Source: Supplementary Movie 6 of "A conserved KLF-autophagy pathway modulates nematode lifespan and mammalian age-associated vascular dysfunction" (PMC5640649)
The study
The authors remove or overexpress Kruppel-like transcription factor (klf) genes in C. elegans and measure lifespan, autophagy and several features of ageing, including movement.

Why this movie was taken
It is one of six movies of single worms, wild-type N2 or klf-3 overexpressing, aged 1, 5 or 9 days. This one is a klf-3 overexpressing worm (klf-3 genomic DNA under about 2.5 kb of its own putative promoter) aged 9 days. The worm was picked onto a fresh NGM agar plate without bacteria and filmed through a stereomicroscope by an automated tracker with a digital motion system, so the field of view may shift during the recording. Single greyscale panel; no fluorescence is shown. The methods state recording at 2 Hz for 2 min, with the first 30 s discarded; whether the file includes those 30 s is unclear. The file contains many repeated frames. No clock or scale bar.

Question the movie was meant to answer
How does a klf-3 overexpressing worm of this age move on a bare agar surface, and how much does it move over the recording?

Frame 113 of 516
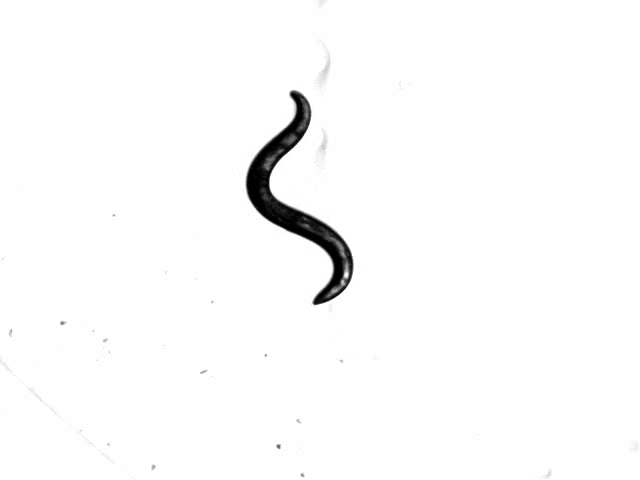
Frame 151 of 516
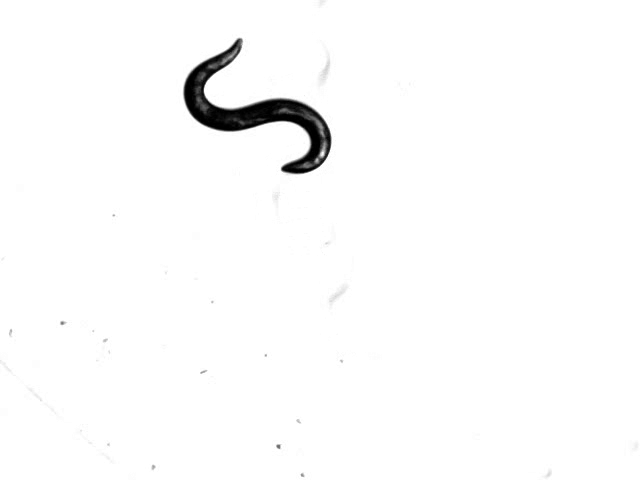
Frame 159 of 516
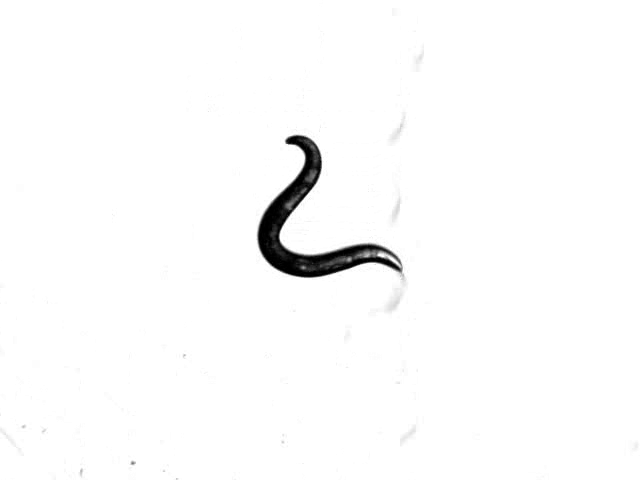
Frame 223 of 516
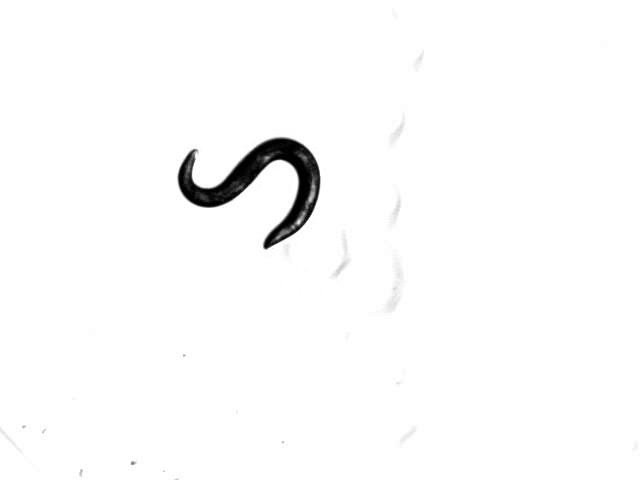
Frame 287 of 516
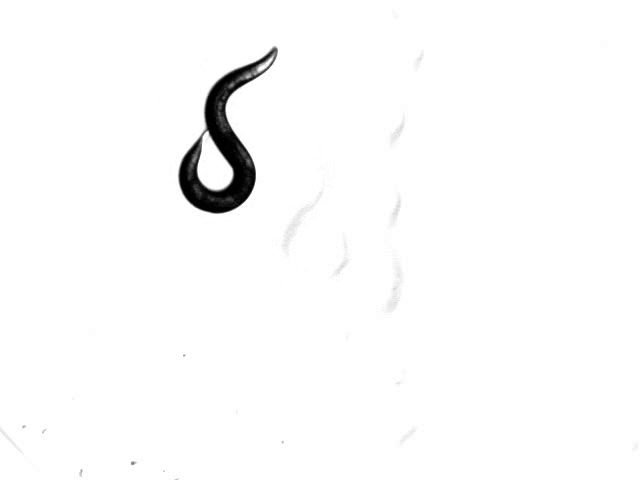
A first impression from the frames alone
Both long reversals start from nearly the same phase of the crawling wave and build the same first tail bend. Seen: before each reversal the head makes a bend away from the omega-turn side (frames 72 and 456). That bend then flattens instead of passing tailward, leaving the front slanted toward the omega-turn side (86 and 484). The tail, already bent out of its track, then deepens that bend and recurves (100 and 499). If frames 86 and 100 are rotated by half a turn, their postures closely match 484 and 499, although the worm faces the opposite way. Inference: switching to backing may be gated by body phase, for example when a tail bend already exists that A-type motor drive can amplify, so the wave reverses from the standing posture instead of restarting. Only two events are seen, so chance is a serious alternative.

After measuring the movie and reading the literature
Two worm reversals begin in similar body shapes
One aged worm twice switched from crawling forward to backward in fairly similar, not identical, body shapes and then began much the same first backward tail swing; two events cannot exclude chance, and a 2008 study already reported that worms tend to switch along particular phases of the crawling wave.

First, what failed or could not be done. The claim needs reversal phases to cluster. In this worm there are two events, and pairs as close arise by chance 26% of the time. Over five switches in three klf-3 worms, whole-wave phase does not cluster (p 0.51). No wild-type movie gave a usable reversal, dorsal side is unknown, and no neuron is recorded, so gating and genotype are untested.

A crawling nematode passes bends from head to tail; to back up, it runs the wave the other way. I measured midline curvature in every frame. Both reversals are real, turning at about frames 77 and 472. In both, bends slow, halt and travel back headward from the standing posture. The reader is right that the wave reverses rather than restarts, but so do 5 of 5 switches examined.

The two turns are 0.11-0.12 cycle apart. Of the named frame pairs only 86/484 matches closely (cosine 0.95), and it follows the turns by 9 and 12 frames. The pre-reversal pair 72/456 matches no better than 15% of frames; 100/499 is about four frames out of step. The approaches differ too: a collapse of the wave before one, a slowdown before the other. The front bend is opposite to the later coil in both, though the second reversal's own turn lies beyond the file.

The tail result is mixed. The standing rear bend, at 80% of the body in both, deepens 3.5-fold in one event and not in the other, against amplification as the trigger. The tail then changes side at +20 frames in 2 of 2 and agrees until about +24, but diverges afterwards (4.0 vs 8.7 at 90% of the body, +28). Younger worms take 5-8 frames, so no fixed delay is shared.

One measurement goes against a pure-chance reading. The strongest rear bend sits at 72-80% of the body in 5 of 5 turns, tighter than random forward frames (p 0.04; 3 of 5 within 77-82%, p 0.07). I chose that test after seeing the data, so it is only a hint of phase bias.

The source paper reports only speed in what I read (Fig. 2g). The idea is in print: Stephens et al. 2008 found pause states at particular phases and wrote that forward-backward transitions occur most often along phase-dependent trajectories.

My reading, by inference: ordinary reversal dynamics, perhaps with that known bias. Dozens of reversals in worms of known dorsal side would decide it.

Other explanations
1. A phase bias of the switch, as in Stephens et al. 2008. For: that paper says transitions occur most often along specific phase-dependent trajectories; within-worm differences are 0.12 and 0.13 cycle in 2 of 2 worms with two switches; rear-bend position p 0.04-0.07. Against: joint within-worm closeness p 0.13; pooled phases p 0.51. About 45% that a bias contributes; compatible with the main explanation.
2. A gate set by an existing tail bend that A-type motor drive amplifies. For: a rear bend peaks at 76-80% in 4 of 5 turns, and it deepens 3.5-fold in the first main event. Against: no deepening in the second, so 1 of 2; the day-5 bend lies further forward (72%); in the three younger-worm switches the tail changes side within 5-8 frames, leaving little time to deepen. No neural data. About 10%.
3. Match helped by choice of frames. For: 86 and 484 both follow the turn, and each posture recurs once per cycle. Against: the match persists about 30 frames at one fixed lag. About 50% that it explains part of the claimed onset match.
4. Tracking or stage artefact. No stage jump in either main window. Under 3%. Stage moves do touch both day-1 switches, but curvature does not depend on image position.
5. klf-3 overexpression or age. Cannot be tested: no wild-type reversal was usable.

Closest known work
Nearest: PMC2276863 (Stephens 2008; opened by keyword). Same: two-mode wave phase from midlines, abrupt forward-backward switches, two pause states at stationary phases, and the statement that the transition 'is not arbitrary, but occurs most often along specific phase dependent trajectories'. Differs: not one aged klf-3 o/e worm; no tail-bend timing in the passages read. Left as new: only the tail timing in two events of one worm.
PMC3240223 (Stephens 2011 abstract; opened). Same: stochastic shape dynamics predict stereotyped reversal trajectories. Differs: a model, no tail analysis.
PMC5780044 (A motor neurons as backward oscillators; opened by keyword). Same: A motor neurons drive backward waves. Differs: no test of forward-phase gating in the passages read.
PMC7014571 (nested dynamics; opened by keyword). Same principle: head casts start only at restricted wave phases. Differs: head casts, not reversals.
PMC10617738 (opened): no keyword match for phase or posture; its abstract reports that turning suppresses mechanosensory reversals.

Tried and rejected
Head labels wrong after coils (main after 255, day 5 after 250) were flipped before comparing. Single-wavelength sine fits gave unstable wavelengths at the first turn; their phases (0.86-0.90 vs 0.98-1.00) are again about 0.1 apart, so served only as a check. Day-1 velocities near 320-328 and 454-460 look like stage moves, so curvature phase was used. N2 day 5 was left out of phase analysis because of coils; backward steps in N2 day 9 (97-145) coincide with near-standstill and poor midlines and were not counted. A fixed tail delay across worms was tested and rejected (20, 20 vs 5, 6, 8 frames). My earlier wording that the first new tail bend is almost identical was too strong and is narrowed: it holds to about +24 frames only.

